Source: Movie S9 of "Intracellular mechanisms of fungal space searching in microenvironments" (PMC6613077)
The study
The authors grow the filamentous fungus Neurospora crassa in transparent microfluidic chips made of the elastic polymer PDMS, and use live laser-scanning confocal imaging to ask how the inside of a hypha (a growing filament) behaves when walls, corners and narrow channels constrain it. They follow the Spitzenkörper, an assembly of vesicles at the hyphal tip, and microtubules.

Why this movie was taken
It belongs to the set on frontal encounters between a hypha and a PDMS wall; here the wall is described as soft. The strain used in the study carries GFP-tagged microtubules, but no green channel is shown here. Red is the dye FM4-64, used as the marker for the Spitzenkörper. Three panels show the same field: left, red fluorescence; middle, transmitted light; right, overlay of the two. There are 51 frames; the frame interval is not given and no clock is printed. Scale bar 5 µm.

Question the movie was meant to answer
How do the hyphal tip, its Spitzenkörper and the PDMS wall each behave over time when a hypha meets the wall?

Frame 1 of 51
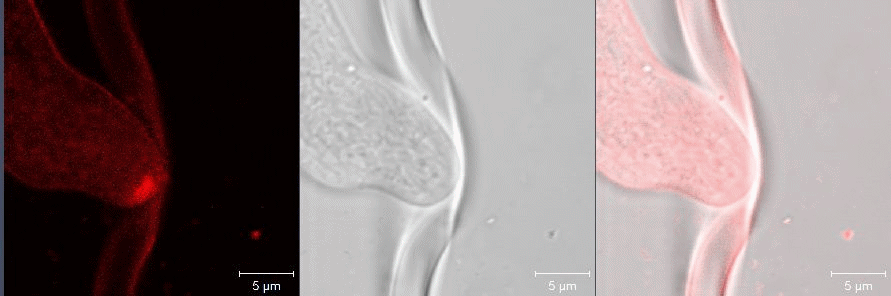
A *Neurospora* hypha is pressing its growing tip into a soft PDMS wall. In other work, hyphae extend by secretion at the apex: motors carry vesicles of wall-building enzymes and membrane along microtubules and actin to the Spitzenkörper, which gathers them and directs their fusion with the nearby membrane. Turgor stretches the newly made, still pliable wall there, so the Spitzenkörper's position tends to set the direction of growth. FM4-64, a membrane dye, marks this vesicle cluster; the microtubules are not shown here.

The encounter is already under way. The blunt apex, packed with granular cytoplasm, lies flush against the PDMS, which bows outward and narrows to a thin line at the contact, while on either side it remains a band several micrometres thick. The hypha is probably deforming it with turgor-driven force, although one frame cannot show when the bend arose. The dye signal along the band itself is probably FM4-64 taken up by the PDMS, not fungal membrane.

The Spitzenkörper is still assembled, as a compact, bright, elongated cluster, but it sits off-centre, near one shoulder of the apex beside the wall. Secretion may therefore already be biased to that side. The test is whether it stays, dissolves or moves, and whether tip and wall follow.

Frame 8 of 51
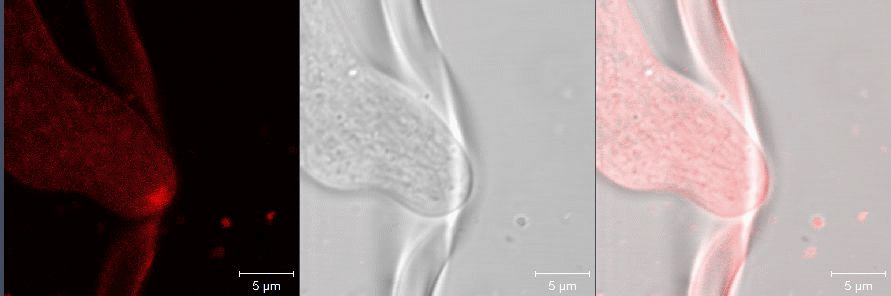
The hypha keeps growing despite the obstacle: its apex advances by roughly 1 to 1.5 µm, and already within the first few frames its rounded rim begins to separate from the PDMS line. By now that line crosses the apex, with a cap of hypha beyond it. The tip is therefore no longer simply pushing the wall ahead of itself. The authors' caption calls this penetration of the soft wall; a single optical plane cannot by itself exclude slipping over or under its edge.

The PDMS responds as the tip gets through. The line at the contact stays behind and, if anything, slips back by a few tenths of a micrometre, so its outward bow flattens slightly, while the near faces of the wall bands on either side shift about 0.5 µm in the direction of growth, probably dragged or pushed by the widening hypha.

The Spitzenkörper persists and travels about 1.5 µm forward with the apex on the same shoulder, so vesicle supply and secretion probably continue through the contact. It keeps its size but grows dimmer relative to the cytoplasm, which itself fades by only about 4%. Bleaching alone is therefore an unlikely cause: the cluster may already be losing vesicles while the tip is still working through the wall, or leaving the optical plane.

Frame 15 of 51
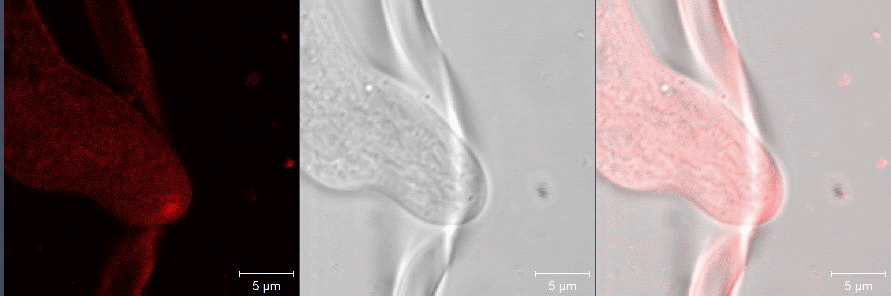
The hypha keeps extending past the wall at a fairly steady pace, adding about another 1.5 to 2 µm while the PDMS line crossing its tip stays almost where it was. The near faces of the flanking wall bands still creep forward by about 0.2 µm, much less than before. Growth has therefore become largely uncoupled from visible wall bending, which favours the apex passing over, under or through the barrier. The apex stays smoothly rounded, so turgor is probably still stretching new wall without strong confinement ahead.

The Spitzenkörper advances with the apex and keeps to the same shoulder, but it holds less dye. It shrinks to a smaller, rounder focus in the last two frames without a lasting gain in brightness, and its FM4-64 signal above the cytoplasm falls to roughly half that at the start. The cluster is therefore more likely losing vesicles than tightening, although a change of optical plane could contribute. That shoulder moves outward as well as forward, consistent with secretion there steering growth.

Behind the tip, a refractile granule shifts forward by about 2 µm while the nearby flank barely moves, so cytoplasm is probably flowing or being transported forward within a fixed subapical cell wall.

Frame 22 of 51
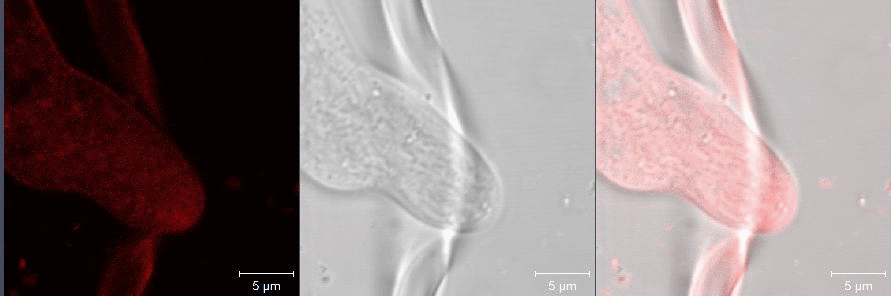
The hypha keeps extending, by about 1.3 µm at a fairly steady pace, while its Spitzenkörper loses its compact form. The FM4-64 focus is clear at first, then becomes weaker and more diffuse, briefly shows a small spot, and ends as a faint haze across the apical dome. General bleaching is an unlikely sole cause, because the surrounding cytoplasm dims far less. The vesicle cluster may be dispersing, or the apex may be carrying it out of the optical plane as it passes the wall. The softer transmitted-light outline of the tip makes the second possibility real.

Small refractile granules now lie inside the dome, close to its front. Large organelles are normally kept out of the Spitzenkörper region, so this fits a partial loss of apical organisation, but does not prove it.

The apex stays round and broad, so secretion and turgor-driven expansion probably continue, perhaps less focused. The PDMS line barely moves.

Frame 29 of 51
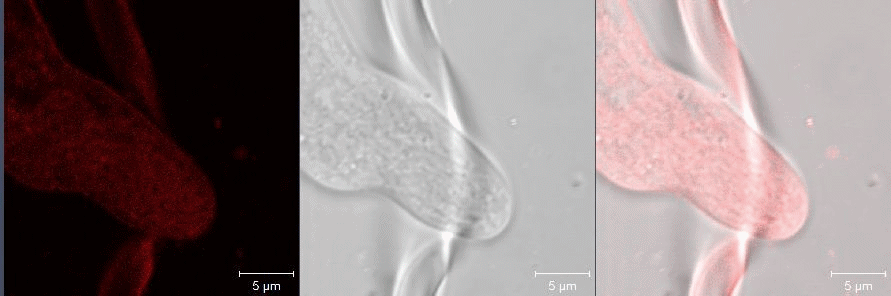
The hypha keeps extending without a visible Spitzenkörper. The FM4-64 haze that still favoured the leading shoulder at the start fades over the first few frames, and by the end the dome is almost as evenly stained as the cytoplasm behind it. Because the haze fades relative to that cytoplasm, bleaching alone is an unlikely cause. The vesicle cluster has probably dispersed further, although a small cluster could still lie outside the optical plane.

The apex nevertheless advances by about 1 µm, somewhat more slowly than before, and remains a broad, blunt dome. Continued extension implies that vesicles still deliver membrane and wall material, probably spread over more of the dome, while turgor expands it. In other work on *Botrytis*, hyphae can elongate with vesicles spread in a crescent under the apex, though those keeping a Spitzenkörper elongate faster (PMC12704382). *Neurospora* hyphae squeezed into narrow channels, by contrast, lose the cluster as they stop growing (PMC8092280). Here growth goes on and its direction has barely changed.

The PDMS line again stays nearly still, so the advancing tip adds no visible bending.

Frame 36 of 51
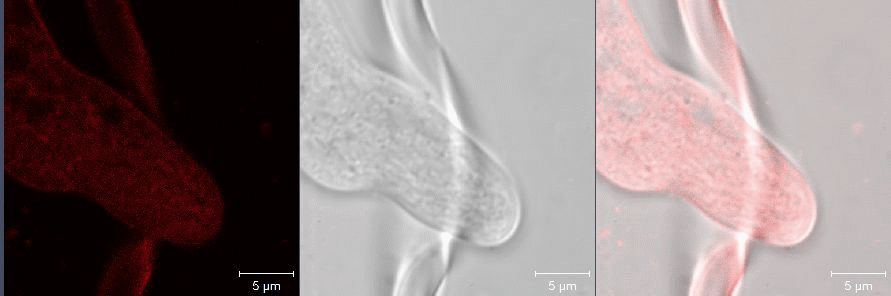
The hypha keeps elongating slightly more slowly, adding about 0.9 µm along its existing axis, still without a visible Spitzenkörper. No FM4-64 focus re-forms in the dome, which stays nearly as evenly stained as the cytoplasm behind it. Because the dome's outline is now fairly crisp, gross defocus is a less convincing explanation, although a small cluster could lie above or below the plane. Vesicles are probably still reaching and fusing with the apical membrane, but over a broad area, which fits the blunt, rounded tip.

Behind the tip, a dye-excluding patch about 2 µm across, possibly a nucleus or vacuole, drifts forward by about 1.2 µm while the adjacent flank hardly moves. This supports the earlier inference that cytoplasm migrates inside a fixed subapical wall, at least keeping up with the apex.

The PDMS line stays in place, so growth still adds no visible wall deformation.

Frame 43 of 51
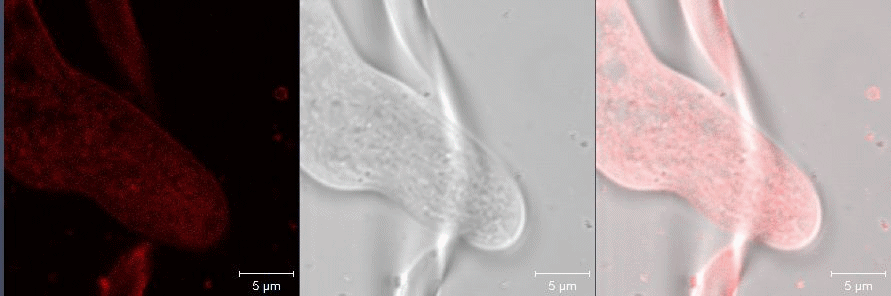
The hypha's tip growth is slowing gradually. Up to the frame before last the apex adds about 0.6 to 0.7 µm along its old axis, continuing a decline seen over the previous intervals. In the last frame the plane of focus jumps, so its apparent standstill says little about growth. No Spitzenkörper returns: FM4-64 remains almost even across the dome, with no focus at the leading shoulder, and the new optical plane shows none either, which weakens, without excluding, the idea that a cluster was hiding just outside the earlier one. Without a cluster to concentrate vesicles, fusion is probably spread over the blunt apex, so each patch of wall receives less new material and yields less to turgor. This fits slower growth, but lower turgor or reduced vesicle supply could slow it too, and this movie measures neither.

The dye-excluding patch behind the tip keeps drifting forward, by about 1 µm, so cytoplasm goes on migrating at least as fast as the apex advances.

The PDMS line crossing the hypha stays in place. The changed outline of the wall bands in the last frame comes with the focus jump, so it is not evidence of the wall bending or relaxing.

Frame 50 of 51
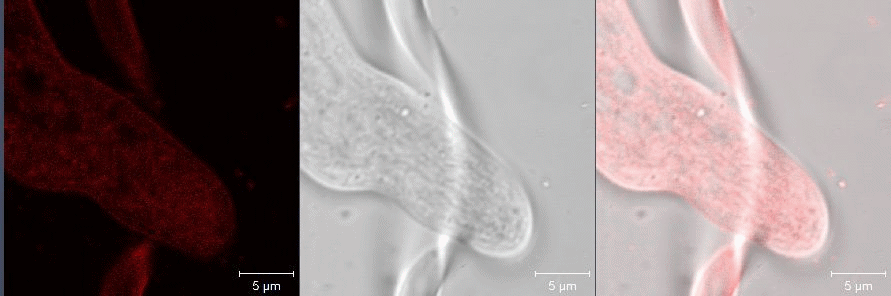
The hypha goes on growing: from the start to the end of this interval the apex gains roughly 0.8 to 1.1 µm. It seems to stand still at first and then step forward, but the apparent standstill lasts only while the focus is displaced, and the step comes as the focus partly returns. Measured from before the focus jump, the average pace is at most slightly below that of the preceding frames. A true pause or growth pulse therefore cannot be claimed; slow, continuous extension fits as well.

No Spitzenkörper re-forms: FM4-64 stays diffuse across the blunt dome in each of the planes that the shifting focus happens to sample. That makes a hidden cluster less likely, though this is not a full z-stack. Vesicles probably still fuse over a broad area.

Behind the tip, the dye-excluding bodies, possibly vacuoles or nuclei, drift forward by roughly 1 µm, so cytoplasm keeps pace with the apex. Fine threads, probably mitochondria, run along the hypha's axis into the dome.

The wall's outline changes with the focus, so no recoil or further bending can be read from it.

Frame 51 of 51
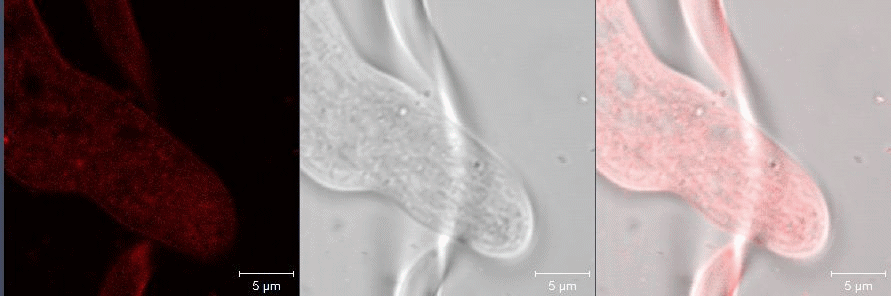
The hypha barely changes in this single-frame step: the apex holds its position within measurement error, one interval being too short to tell a pause from slow growth. No Spitzenkörper reappears, and FM4-64 stays diffuse across the blunt dome. Two small FM4-64 spots show up well behind the apex, probably endosomes or other membrane organelles passing through the optical plane. They are too far back to be a rebuilt Spitzenkörper, and one frame cannot show where they came from. The dye-excluding bodies shift slightly in outline, as expected if organelles keep moving in the cytoplasm.

The PDMS line stays put in this last step. Overall, the tip met a bowed wall and broke past its line within the first few frames, as the bow flattened slightly and the flanking wall faces shifted forward. Its Spitzenkörper faded progressively from the first interval, during contact and early passage, and was no longer visible by about frames 25 to 29. The tip then kept growing, gradually more slowly, along nearly the same axis. A compact cluster was thus probably not essential for continued extension, although one outside the sampled planes cannot be excluded.

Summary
A hypha elongates by secreting membrane and wall material at its apex while turgor stretches the new wall. The Spitzenkörper normally gathers the secretory vesicles and focuses their delivery. The frame interval is unknown, so times are frame numbers. At frame 1 the apex presses against an outwardly bowed PDMS wall, with a compact FM4-64-marked Spitzenkörper on one shoulder. Within the first few frames the tip's rim separates from the wall line, and by frame 8 a cap of hypha protrudes beyond it; the authors call this penetration. The Spitzenkörper advances on the same shoulder but fades from the start: its signal above the cytoplasm is down by about a quarter at frame 8 and about half at frame 15. Between frames 15 and 22 it becomes diffuse, and by frame 29 the dome is almost evenly stained. No cluster visibly re-forms. The apex nevertheless keeps extending, fastest around frames 8–20 and gradually more slowly afterwards; an apparent pause at frames 43–47 coincides with a focus shift. In total it gains roughly 7–8 µm. Vesicles probably still fuse there, over a broader area. Behind the tip, organelles move forward while the flanks hardly move, so cytoplasm migrates within a fixed subapical wall.

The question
The movie answers partly. The tip is not stopped: it meets the bowed wall (frame 1), passes its line (frames 2–8) and continues along nearly the same axis to the end. The Spitzenkörper survives contact and early passage but weakens throughout (frames 1–15), then disappears from view (frames 16–29) and does not return, even in the other optical planes sampled when the focus shifts (frames 43–47). The wall is already bent at the start. As the tip gets through, the bow at the contact flattens by a few tenths of a micrometre, and the near faces of the flanking wall shift about 0.5–1 µm in the direction of growth, mostly before frame 15; after that the wall stays nearly still. First contact and the onset of bending are not shown. One optical plane cannot prove how the tip passed or fully exclude an out-of-plane Spitzenkörper, and without a frame interval there are no absolute rates.

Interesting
First, the Spitzenkörper's loss is gradual and begins while the tip is still working through the wall, which fits the authors' reading that it disappears as the tip exerts pressure. Yet it vanishes fully only well after the tip has passed the line. Changing mechanical load might destabilise it, but light damage or focus could contribute. Bleaching alone is unlikely, because the cytoplasm dims far less, and in another movie of this study an FM4-64-loaded hypha following a wall still shows its Spitzenkörper at the end. Confidence is moderate. Test with fast z-stacks, a tagged vesicle marker such as a chitin synthase, and equally illuminated unobstructed hyphae.

Second, the apex advances toward the Spitzenkörper's shoulder and broadly keeps that heading after the cluster fades. Cortical polarity proteins or the existing wall shape might preserve direction. Persistence is fairly clear; the mechanism is a guess. Test by imaging polarisome and exocyst proteins, then disrupting the Spitzenkörper in unobstructed hyphae.

Third, dye-excluding bodies become visible behind the tip from about frame 22, while the Spitzenkörper is dispersing, and drift forward with the apex at about 1 µm per seven frames; small granules enter the dome at about the same time. Weakened apical organisation may let organelles approach, although normal forward transport or a changed focal plane could explain this. Confidence is low. Test with nuclear, vacuolar and mitochondrial markers, measuring their distance from the apex before and after Spitzenkörper loss.

